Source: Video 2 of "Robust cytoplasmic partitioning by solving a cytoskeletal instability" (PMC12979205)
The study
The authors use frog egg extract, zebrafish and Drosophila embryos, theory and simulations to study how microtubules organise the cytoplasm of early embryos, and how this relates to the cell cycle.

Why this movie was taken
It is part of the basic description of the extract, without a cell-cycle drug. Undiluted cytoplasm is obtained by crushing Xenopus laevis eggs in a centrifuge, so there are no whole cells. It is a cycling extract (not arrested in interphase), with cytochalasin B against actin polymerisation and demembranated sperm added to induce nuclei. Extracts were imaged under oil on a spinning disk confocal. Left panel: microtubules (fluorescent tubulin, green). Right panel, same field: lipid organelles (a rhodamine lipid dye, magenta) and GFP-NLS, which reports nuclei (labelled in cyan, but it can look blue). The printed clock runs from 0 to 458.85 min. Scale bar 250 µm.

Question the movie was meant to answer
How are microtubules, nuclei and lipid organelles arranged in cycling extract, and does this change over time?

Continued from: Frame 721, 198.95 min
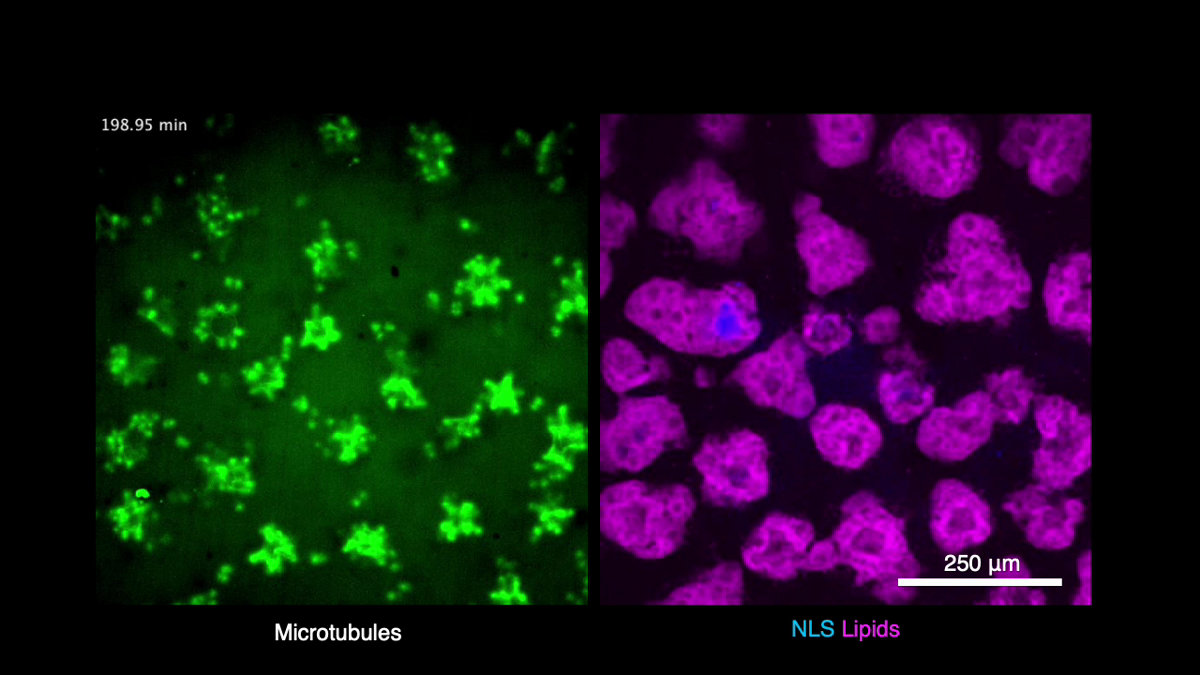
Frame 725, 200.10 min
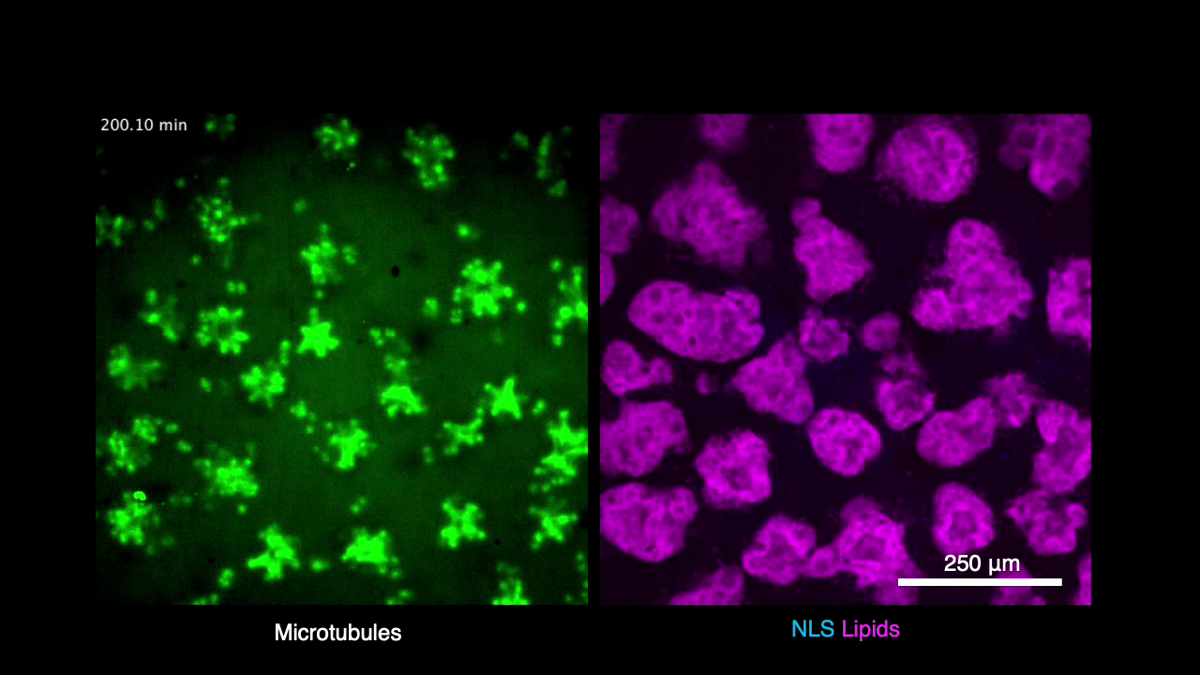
The extract completes its visible nuclear envelope breakdown. The last obvious nucleus, in an elongated lipid mass, loses its GFP-NLS within 1.15 min, and the fainter signal inside several other masses fades too. Loss this fast fits cargo escaping through an opened envelope and diluting into the cytoplasm, rather than slow export or breakdown of the reporter.

The same compartment gives the time order that the held frame could not. Its microtubule foci formed a ring around a tubulin-poor hole while GFP-NLS was retained, and as the cargo leaves, microtubules begin to fill that hole. This supports envelope opening giving tubulin and assembly factors access to chromatin, although chromatin is unlabelled and the two events are too close to order exactly.

Elsewhere the bodies stay compact and multipolar, without radial fringes, so mitotic exit has not visibly begun. Lipid masses keep their positions and general outlines, showing again that organelle compartments outlast the long microtubules.

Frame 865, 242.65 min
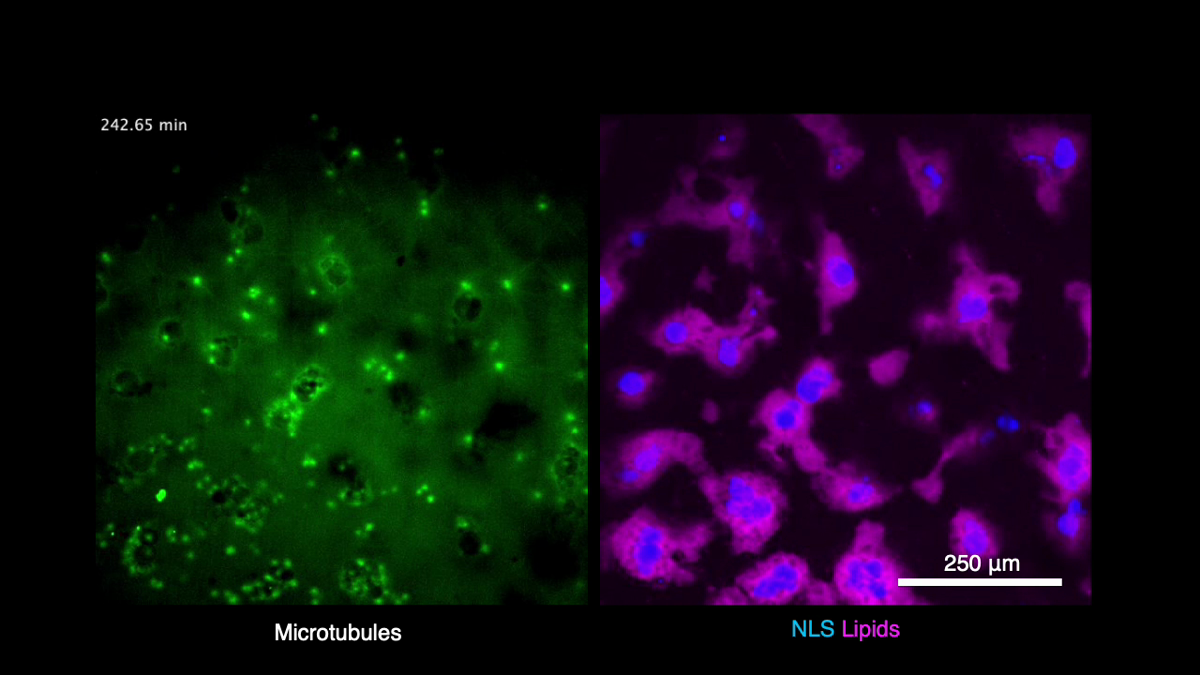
The extract runs another, longer interphase and is only now entering mitosis, starting in one corner of the field. By 208.15 min regrown microtubules form compartments around groups of foci, with narrow gaps that fade by about 228 min. In that corner, lipid masses turn porous after 235.75 min and many small foci surround tubulin-excluding nuclei. Elsewhere lipids stay smooth, including on the flank that led the previous cycles, so the fastest region has moved. That argues against one gradient fixed in the sample; nuclei are known to act as pacemakers in such extracts (PMC7755385, PMC7314552), so a new local source is possible. Nuclei keep GFP-NLS even in the corner, so envelopes there have not yet opened. The cycle now exceeds about 43 min, so shortening has reversed, perhaps as energy or other components run down.

Organisation is also loosening. Nuclei form in clefts from about 215 min and enlarge, but lipid masses become irregular and tailed instead of rounding up. Some arms reach foci away from nuclei, and a few nuclei lie nearly outside lipid. Surplus centrosomes are probably detached, each pulling organelles its own way. The asters also dim, so weaker tracks for dynein could contribute, though bleaching could exaggerate this.

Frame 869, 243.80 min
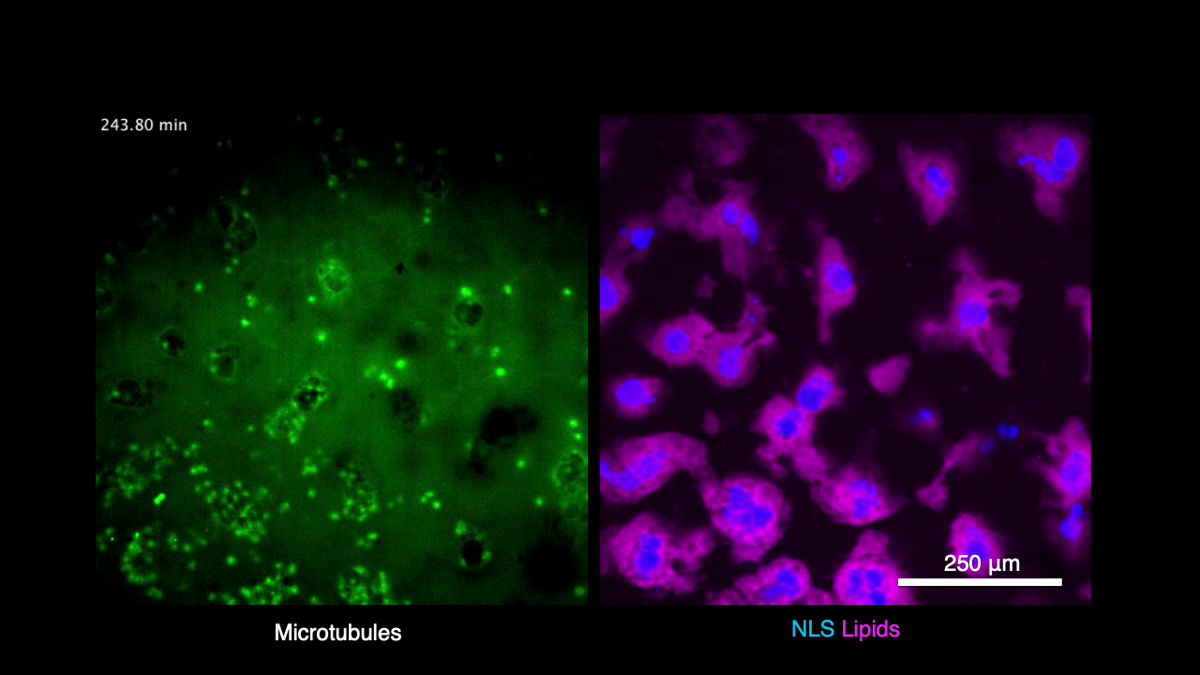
Mitotic entry is probably advancing in the leading corner, but the nuclear envelopes there have not yet opened. Within 1.15 min, small microtubule foci become more numerous around several tubulin-excluding nuclei. One neighbouring compartment, which mostly showed a dark hole before, is now covered by a cluster of foci, while its lipid mass broadens and turns more porous. Farther away most foci stay sparse and most lipid masses smooth, so entry is still local.

Nuclei in that corner keep GFP-NLS, so microtubule and organelle reorganisation again precedes cargo release, as it did in the staggered compartments earlier.

Several nuclei outside the corner look abruptly larger or more lobed, and a faint lipid mass appears. Import is unlikely to act so fast and so unevenly. A similar jump in lipid signal came with every earlier mitotic entry, and a jump in nuclear area with most, while the cytoplasm shifted in one direction; it shifts here too, by about 6 µm. Cytoplasm moving, partly vertically, as the long microtubules let go is therefore likelier than growth, and could also account for some of the added foci.

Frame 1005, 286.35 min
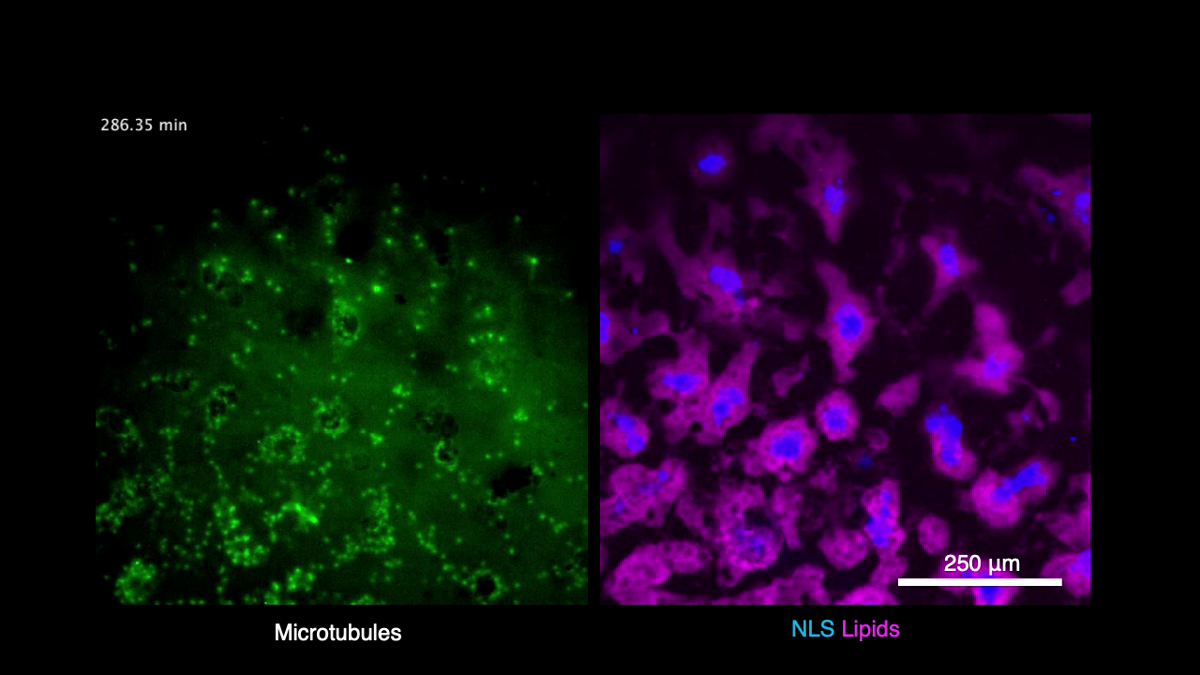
The extract completes another mitosis and interphase, and the leading corner is already entering the next mitosis. By 251.85 min nuclei have lost GFP-NLS almost everywhere, bright foci crowd into clusters, and lipids spread into broad porous masses, confirming that the corner was ahead of a field-wide entry. By about 258 min regrown microtubules outline small compartments separated by narrow gaps, lipids have become smoother but cleft or hollow, and small GFP-NLS spots return in scattered compartments, with no clear lead in the corner.

From 265.65 min nuclei grow, but lipids contract into many uneven bodies, several without a visible nucleus, and foci spread between compartments. Some 300 foci now share about 40 lipid bodies, so most centres hold no visible organelle body of their own. Accumulating centrosomes are probably becoming detached from nuclei as weak asters that pull organelles unevenly, so the compartments fragment rather than duplicate.

At 286.35 min the corner again shows crowded foci, porous lipids and fading GFP-NLS, while most other nuclei keep it. The cycle took roughly 40 min in that corner, so the oscillator is not steadily slowing; spatial order is deteriorating while the clock keeps running.

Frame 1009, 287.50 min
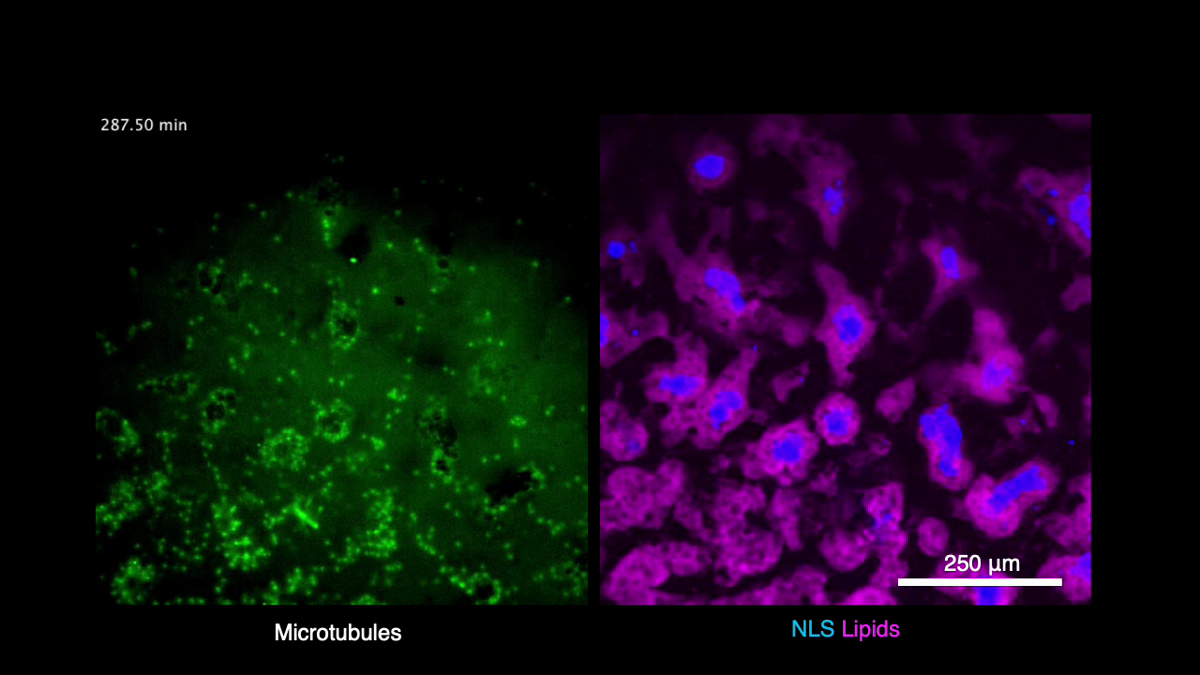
Nuclear envelope breakdown now spreads out from the leading corner. Within 1.15 min, two fading nuclei there lose almost all their GFP-NLS and a third, farther along, drops from several bright lobes to a faint remnant. A neighbour near the field's edge also dims. Nuclei just beyond them stay bright, so this is local release of cargo through opened envelopes, not bleaching. The advance is uneven: some close neighbours still hold their cargo, suggesting that each nucleus also differs in its own readiness.

The microtubules match this order. Crowded foci cover the compartments that have just released cargo, while those retaining it keep rings of foci around tubulin-excluding holes. These rings look clearer around several nuclei farther out, probably the preceding step of mitotic entry. Near the corner, a thin bar of microtubules sharpens, perhaps a bundle between poles, though no clear bipolar spindle is evident.

Lipid masses in the corner remain porous and broad, without obvious separation into new compartments.

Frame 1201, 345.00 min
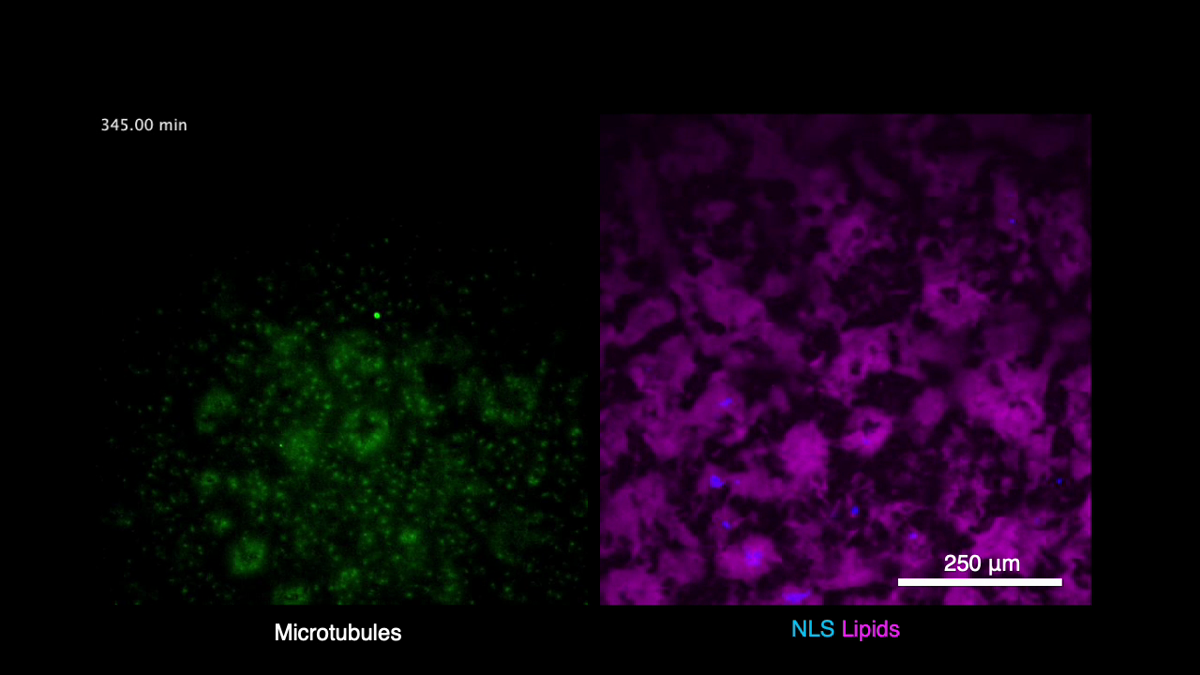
The extract finishes the spreading mitosis, runs another interphase, passes through a further mitosis and is now re-entering interphase. GFP-NLS is almost gone by 296.70 min, returns from about 301 min, is lost again almost everywhere by 334.65 min and reappears by 345.00 min, first toward the leading side both times. Mitotic entry in that corner recurs after roughly 40 min, so the Cdk1 oscillator and its timing gradient probably persist. Cargo loss takes about 7–8 min to reach the far side, roughly 65–75 µm/min, close to the 54–65 µm/min of self-propagating mitotic waves in similar extracts (PMC7755385).

Spatial organisation keeps failing. Microtubule foci fill the cytoplasm without tiled asters or clear borders, and many small nuclei form outside the main lipid masses, probably sharing limited import components. Most foci still lack a lipid body of their own. Several larger lipid masses nonetheless keep their places through mitosis. Now fuzzy microtubule rings surround some, one hollow and another containing a nucleus, so local coupling survives. Tubulin dims further, from the edges of the field inward; weaker assembly is possible, but that pattern also fits bleaching or uneven illumination.

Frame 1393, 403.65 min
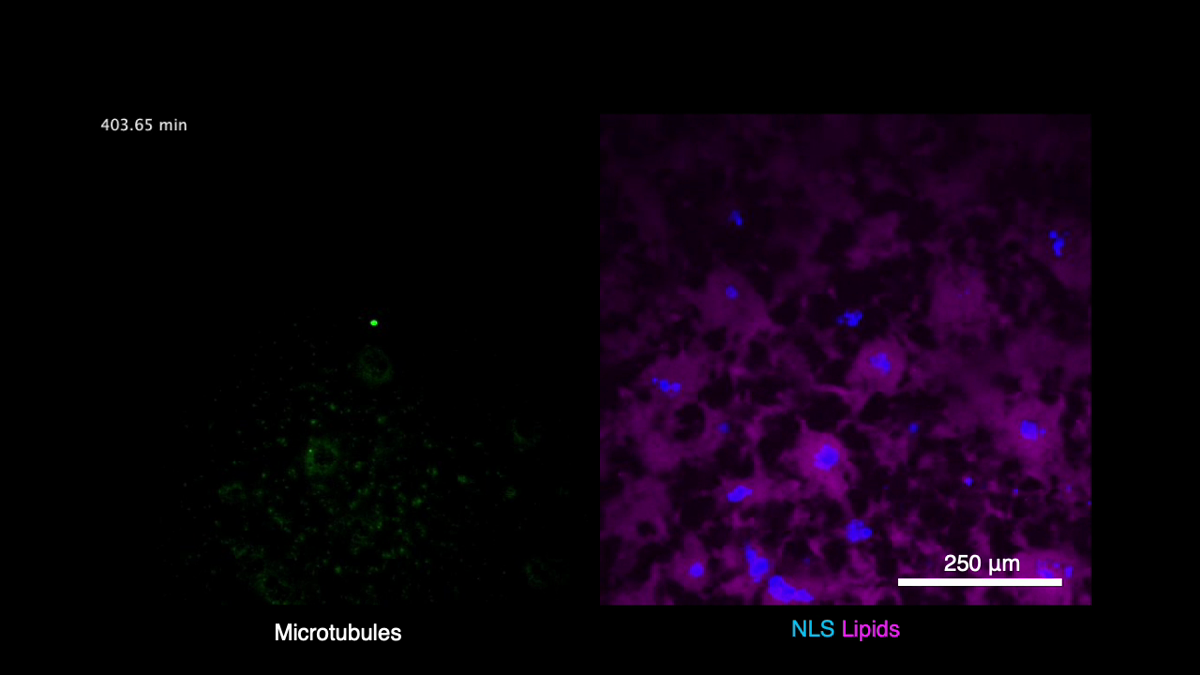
The extract completes another cycle, so import and envelope breakdown keep recurring while microtubule organisation weakens. GFP-NLS fills nuclei until about 364 min. By 374.90 min microtubule foci crowd into clusters, lipids turn porous and cargo is mostly lost on the leading side but kept farther out. It is nearly gone by 384.10 min, returns on the leading side by 393.30 min and is now widespread. This cycle took roughly 44 min, slower than the 40 min before, perhaps because energy or components are running down.

Several thin microtubule rings now surround nuclei inside persistent lipid masses, whereas some nuclei outside them lack rings. The hollow ring I noted at 345.00 min soon gained GFP-NLS, so it probably already held a nucleus before import. Persistence is not guaranteed: one mass spreads and ends without a visible nucleus beside a neighbour that regains its own.

Tubulin dims sharply after mitosis, suggesting weaker assembly, though lipids dim too, so bleaching or focus may contribute.

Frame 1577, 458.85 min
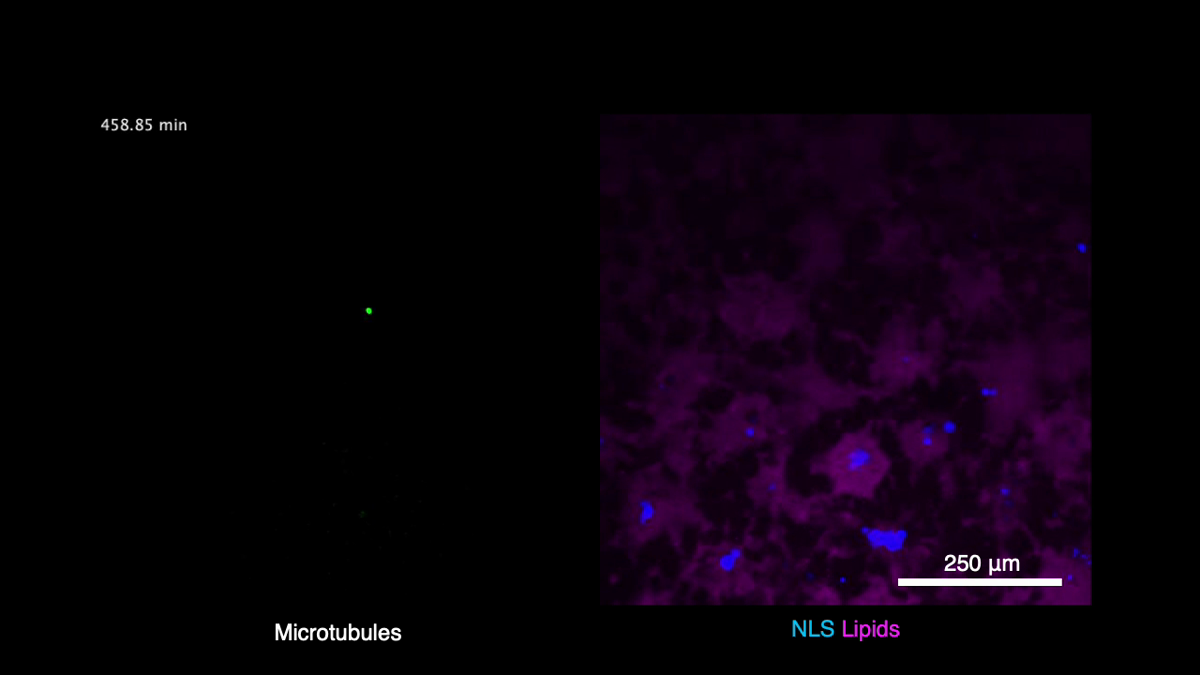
The extract completes one more mitosis and begins another interphase, so its clock outlasts visible microtubule order. By 422.05 min microtubule foci have gathered into a few clusters, while lipids turn porous and nuclei lose GFP-NLS on the leading side first. Cargo is almost gone everywhere by 431.25 min. Envelope breakdown comes about 48 min after the last in the leading corner and about 52 min on the far side, so the cycle is slowing further, after roughly 40 and then 44 min. GFP-NLS starts returning by 440.45 min but spreads more slowly than last cycle, suggesting weaker import or nuclear assembly.

Tubulin brightens in the mitotic clusters, then almost disappears as the foci disperse. Assembly may be failing, but the label has long been dimming from the field edges inward, so scattered microtubules could now simply lie below detection. The one persistent bright spot ignores the cycle and is probably an aggregate.

One large lipid mass hollows in mitosis, then re-compacts around a returning nucleus. Undetected microtubules or membrane cohesion could hold it, while its upper neighbour regains only a faint nuclear spot. Compartment memory therefore survives locally, without the original tiling.

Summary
Asters organise this undiluted cytoplasm: microtubules radiate from centres, and dynein probably gathers lipid organelles there. The cycle, presumably Cdk1-driven, repeatedly dismantles and rebuilds this order. At 0 min, extended asters already held compact lipid clusters. Around 20.70 min their long microtubules disappeared, the first of about ten mitotic entries. Intervals shortened from about 55 to 37 min, then varied, and lengthened over the last cycles from about 40 to 44 to 50 min. Each interphase brought microtubule regrowth early on, then nuclear import; each later mitosis brought loss of GFP-NLS and porous lipids. At 82.80 min, bipolar and multipolar spindle-like figures were clear, and mitotic exit swept across the field. Lipid masses then began to split, but many rejoined around nuclei (89.70–103.50 min, again 133.40–148.35 min), while microtubule foci multiplied. After about 215 min, foci spread away from nuclei and lipid masses became irregular; by 286.35 min the tiling was largely lost. Import and envelope breakdown continued to the end, although tubulin structures were almost undetectable by 458.85 min.

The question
The movie answers this clearly for change over time, and partly for arrangement. In early interphase, lipids sit at aster centres, with microtubule-poor borders between some neighbours (0 min); nuclei later occupy or adjoin these lipid masses (52.90 min). In mitosis, compact spindle-like bodies replace asters, while lipids loosen but keep much of their grouping (82.80, 198.95 min). Over successive cycles, compartments gain centres without generally dividing, then lose regular borders and shape (286.35, 458.85 min). The movie cannot establish cause: DNA, centrosomes and Cdk1 activity are unlabelled. Cytoplasm shifts and lipids brighten at each mitotic entry, so not every new body or larger nucleus formed in place. Tubulin fades from the field edges inward, so late loss of microtubules may be partly bleaching or uneven illumination.

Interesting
Microtubule foci multiply faster than compartments. At the end of successive interphases they rise from roughly 80 to 100, 125, 160 and 290 in view (115, 155, 193, 237, 283 min), while lipid masses stay near 20–35. Centrosome duplication may be uncoupled from partition, although compartments in other egg extracts do divide over several rounds (PMC8465277). I am confident of the increase, moderately of the cause; fragmentation could mimic it. Label centrioles and DNA, and inhibit Plk4.

Split lipid masses rejoin as nuclei form in the clefts (89.70–103.50, 133.40–148.35 min). Nuclei may bind sister asters together, but weakly separated asters could also merge by themselves: in the authors' interphase-arrested extract (Supplementary Video 5), many small compartments coarsen into a few large ones around clustered nuclei. I am moderately confident of the association, less of the cause. Block nuclear assembly or import, or inhibit dynein, and see whether splits persist; compare with intact actin.

Mitotic timing keeps a spatial order, but its source moves. From about 82 to 202 min one flank leads, and the exit front is fast, roughly 200 µm/min; from 242.65 min a different corner leads, and envelope breakdown crosses the field in about 7–12 min, roughly 45–75 µm/min. A timing gradient could produce the fast front, whereas the later speed is near that of self-propagating mitotic waves (54–65 µm/min, PMC7755385), so the slowing cycle may have let a true wave take over. I am confident of the order and the change of source, not of the mechanism. Image a Cdk1 sensor and place a diffusion barrier across the path.

